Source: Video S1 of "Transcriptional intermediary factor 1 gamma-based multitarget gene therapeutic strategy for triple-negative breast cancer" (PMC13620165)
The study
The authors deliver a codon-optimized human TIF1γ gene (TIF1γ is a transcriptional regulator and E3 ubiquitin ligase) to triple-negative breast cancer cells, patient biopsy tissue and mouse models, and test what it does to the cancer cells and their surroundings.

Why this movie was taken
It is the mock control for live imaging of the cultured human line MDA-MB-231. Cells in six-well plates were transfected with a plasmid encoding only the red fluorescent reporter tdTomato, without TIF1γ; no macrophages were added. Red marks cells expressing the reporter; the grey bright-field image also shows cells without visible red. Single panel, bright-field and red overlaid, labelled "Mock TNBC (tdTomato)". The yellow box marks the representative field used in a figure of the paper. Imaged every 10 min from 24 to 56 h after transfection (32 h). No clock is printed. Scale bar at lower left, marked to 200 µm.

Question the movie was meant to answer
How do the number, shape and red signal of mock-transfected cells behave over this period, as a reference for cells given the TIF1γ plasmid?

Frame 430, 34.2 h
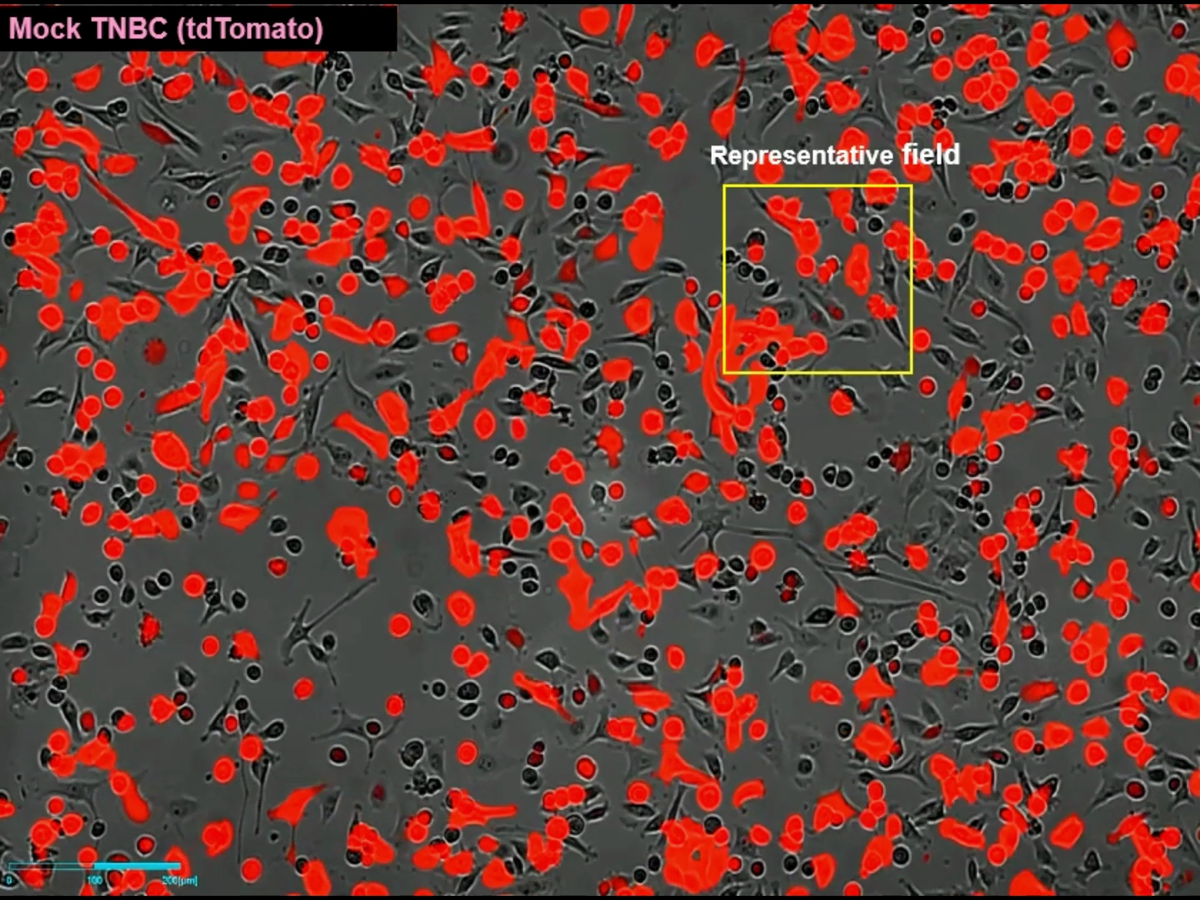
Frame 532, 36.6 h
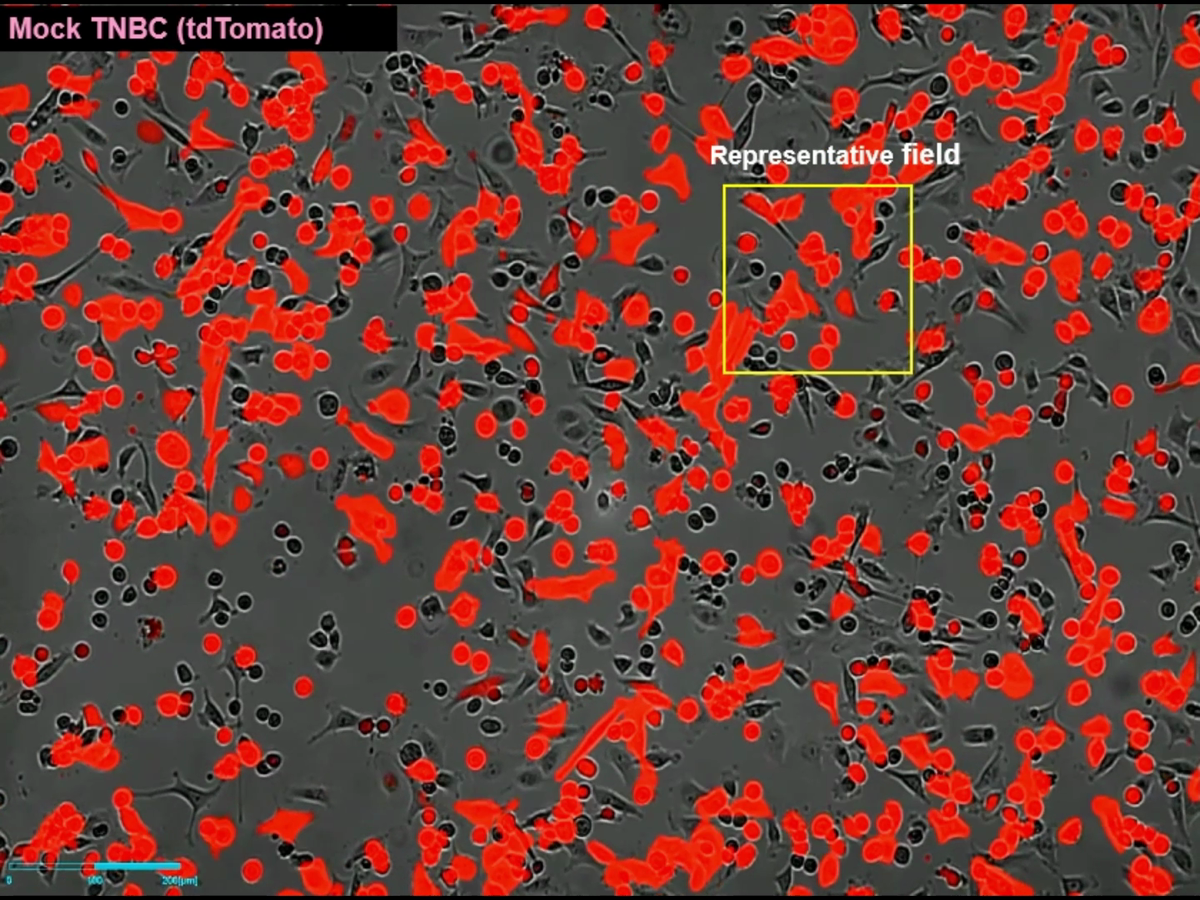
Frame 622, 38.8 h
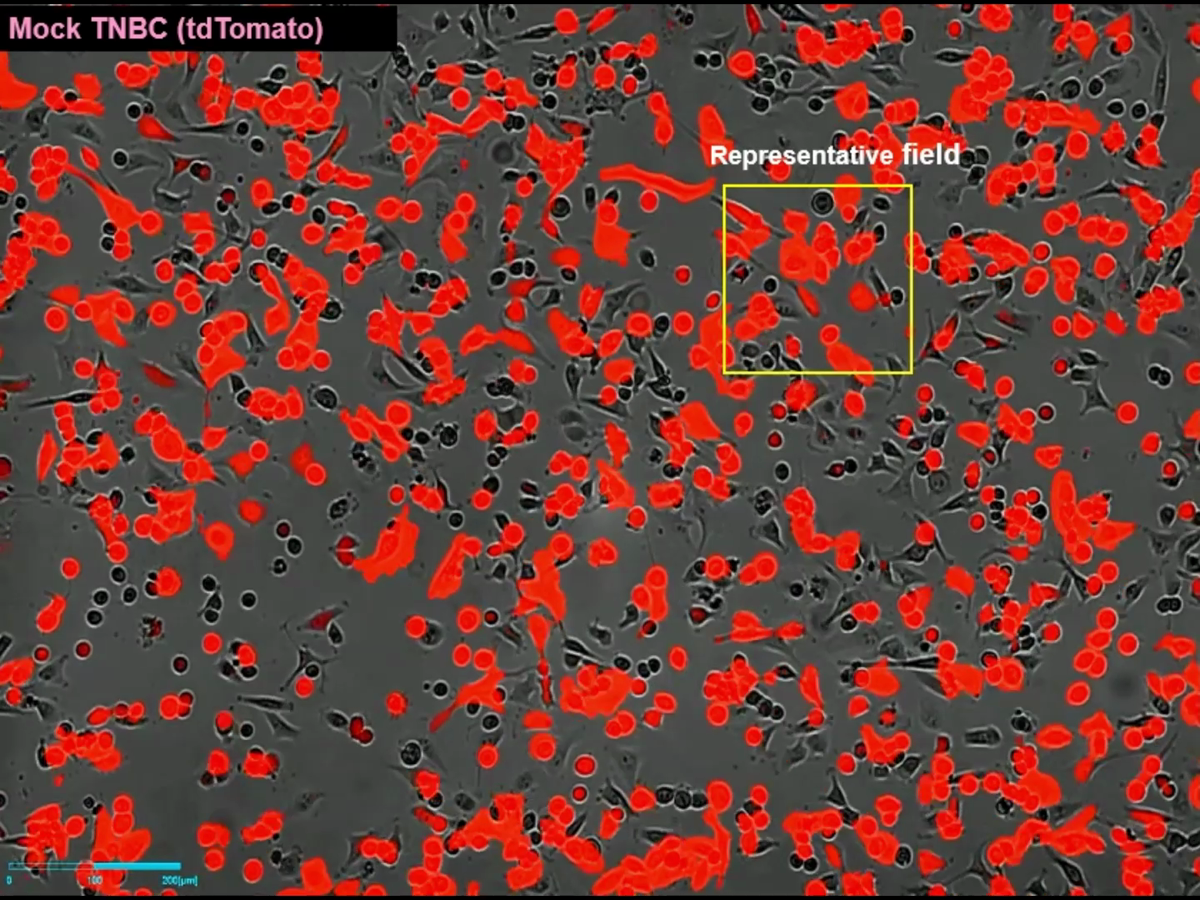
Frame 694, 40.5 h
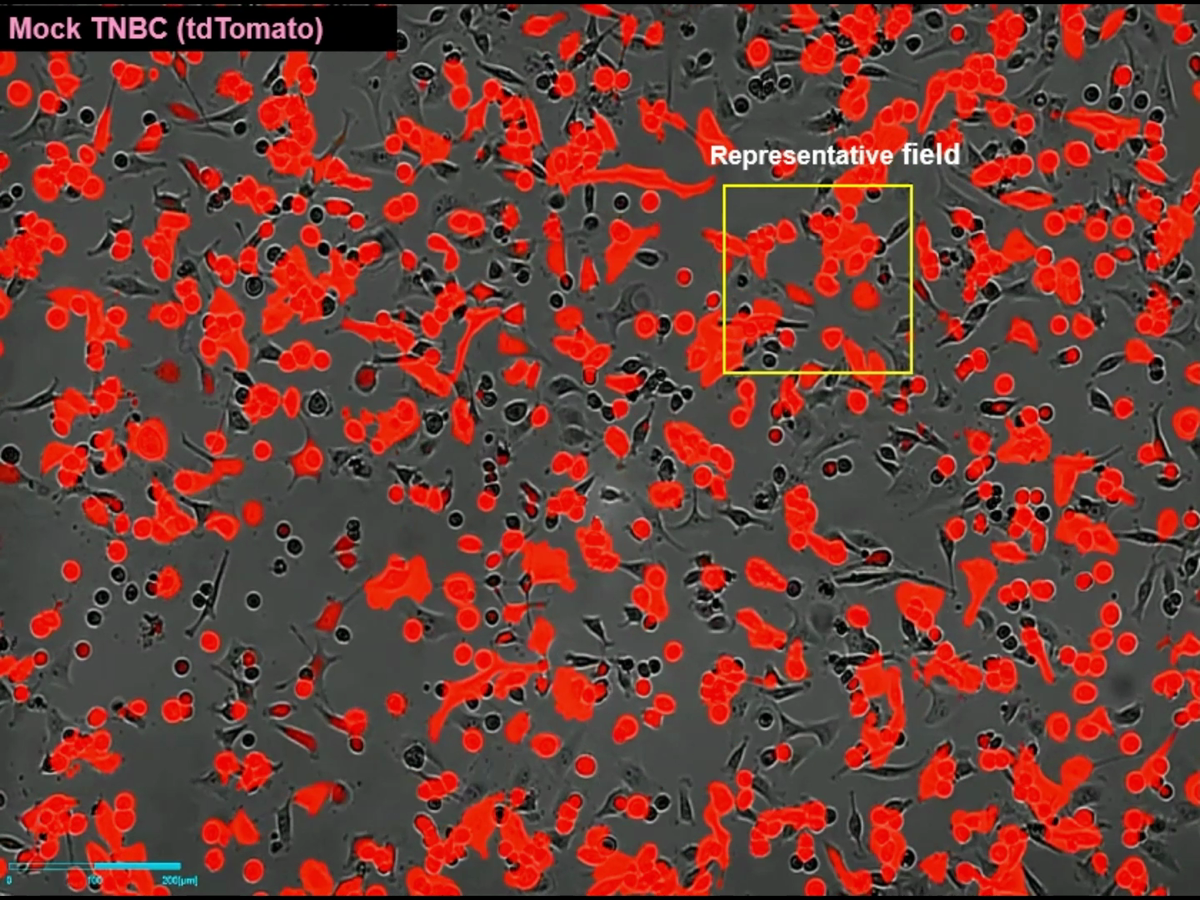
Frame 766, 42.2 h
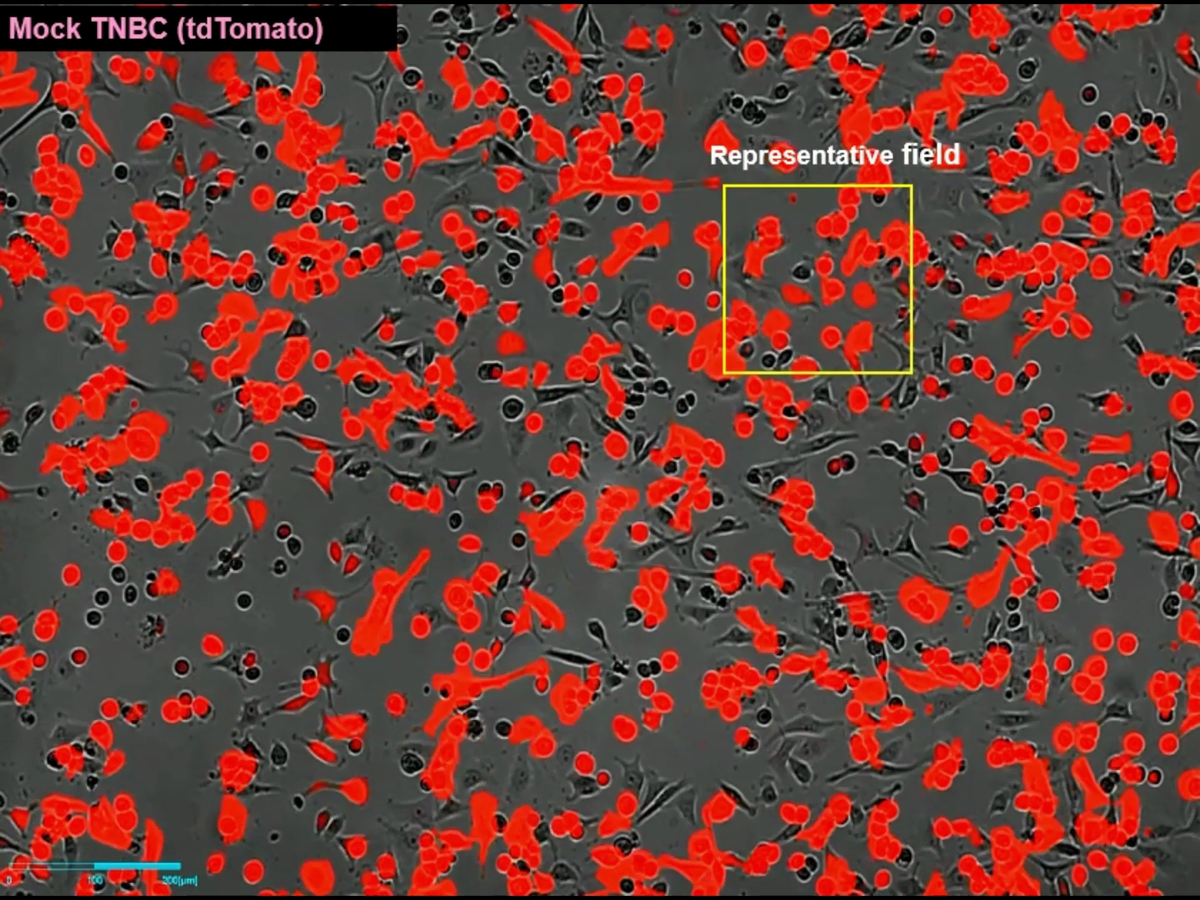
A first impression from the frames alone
A multipolar division in mock cells yields at least three living daughters with unequal reporter. Per the notes, the frames show a smooth sphere held for about 20 min, about four similar lobes at 36.6 h, and at least three separate spread cells by 37.5 h that crawl apart. One daughter keeps clear tdTomato and the others are nearly dark. Multipolar division is established in cancer lines with extra centrosomes, but its daughters often fare badly, so short-term viability is worth noting. Inference: cytoplasm or plasmid was shared unequally. The event occurs without TIF1γ, so the control has its own rate of abnormal division.

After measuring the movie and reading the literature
Control cancer cell splits into three living cells
One control breast cancer cell drew into four lobes and became three separate crawling cells, one of which split abnormally again about ten hours later; the unequal red colour of the daughters is largely a display and shape effect.

No DNA or spindle marker is present, so spindle polarity and nuclei in the daughters cannot be tested. What follows concerns one cell and its three daughters.

The event is real. In the mock well a flat, faintly red cell drew in, stayed round for three images and at frame 532 showed four lobes; by frames 556-574 there were three separate, spreading cells. The ground is clear in every distinct image, so immigrants do not explain the count. A nearby dark rosette proved to be a two-way division touching two older cells, so the check can reject. One lobe was lost between images; merging is inferred.

All three daughters crawled. The smallest was lost after about frame 628. The right one was followed to about 898, the large red one to 904 by track and 934 by eye. The large one then rounded and showed at least three lobes at frame 940, though only two free cells are certain afterwards. The gap is 68 images: 9.7 h on the frame axis, 11.3 h at the stated interval. These disagree, and either is short for a full cycle (established knowledge).

Unequal inheritance of tdTomato is not supported, though not excluded. Early values are very uneven. Yet the right daughter rose from mean 30 to 81 and fell to 27, and its bright sister sank to 24 and returned to 85, all without division. Shape, focus and the display cut-off therefore change visible red several-fold. Against this reading, the right daughter's total stayed about half of its sister's, in about half the area, and the two were not compared in equal shape.

Lobed splits are not unique to this cell. A detector gave 194 candidates in this movie and 38 in the TIF1γ movie. About six others here, and one there, were lobed, but several clearly ended as two cells and none was confirmed to give three. Lobing alone is thus weak evidence for extra poles, and no rate for the control, or comparison with TIF1γ, is justified. The first reader's 'own rate of abnormal division' is narrowed to 'at least one such division'.

The source text, Fig. 3 legend and supplement do not mention it; figure images were unavailable. The nearest paper, PMC13267767, already reports fusion of multipolar daughters, survival and recurrence in lineages. Others report four poles giving three daughters, multipolar division of polyploid cells and high survival after spontaneous tripolar mitosis. This is a clean, ordinary case with a probable second-generation repeat.

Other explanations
1. Neighbours moving in: contradicted by every distinct image 502-586; 0.03.
2. Two-way division with blebs or anucleate lobes: lobed splits that ended in two cells exist (S1 frames 40 and 100, S2 frame 202). Against it here: three products spread and crawl. For it: A is smallest, followed only to about frame 628, nucleus not visible; 0.12.
3. Apoptotic fragmentation: products spread, two persist 8-9 h, one divides; 0.02.
4. Real unequal reporter share: early values (57,000, 7,900, 3,200) and later totals (46,000 against 22,500) favour some inequality in amount; C's later mean brightness near B's argues it follows size. C was narrower then, so equal mean is not proof of equal concentration; A untestable; 0.35.
5. The cell at 922-934 is not B: small steps, but identity from 910 is by eye; 0.08.
6. Second split is two-way with blebs beside a red neighbour: only two free cells are certain; 0.4.
7. Lipofection toxicity as cause: untested.

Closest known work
Nearest: PMC13267767 (opened), HCT116 after induced genome doubling: daughters of tri- and tetrapolar segregation often fuse into multinuclear cells, some survive, multipolar segregation recurs in lineages. Differs: induced, another line, DNA marker. What is left as new: one uninduced example in an MDA-MB-231 mock control, without a DNA marker.
PMC2289843 (opened): tetrapolar metaphase giving three daughter nuclei in HEK293; no fate over the next cycle.
PMC6721694 (opened): MGC-803 and MCF-7; polyploid cells from failed cytokinesis or fusion often divide multipolarly; spontaneous rate 0.59% and 1.37%.
PMC13325660 (opened): spontaneous tripolar mitosis in MCF10A about 1-2%, 99.4% surviving past 24 h, so short-term viability is not surprising.
PMC4496369 (abstract only): extra centrosomes common in triple-negative tumours.

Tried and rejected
Immigration of neighbours (rejected from full-rate crops). Unequal reporter from early intensities (undercut by following the same cells). Mother's origin: flat dim cell from about frame 352, unclear earlier. Adjacent threaded cell showing about three lobes at 574 drew back to two bodies; its thread appears only when the cells touch (466-484), so no sisterhood. Dark rosette at (320,630), frame 532: a two-way division beside two older cells. Detector recovered the index cell and two test cells, giving 194 candidates in S1 and 38 in S2; these include false hits (label text, static cells), and true divisions were not formally counted, so my earlier approximate totals are withdrawn. About six other S1 candidates look lobed at one image; none was confirmed to give three living cells. Mock versus TIF1γ rate: rejected, too few and unequal detection.

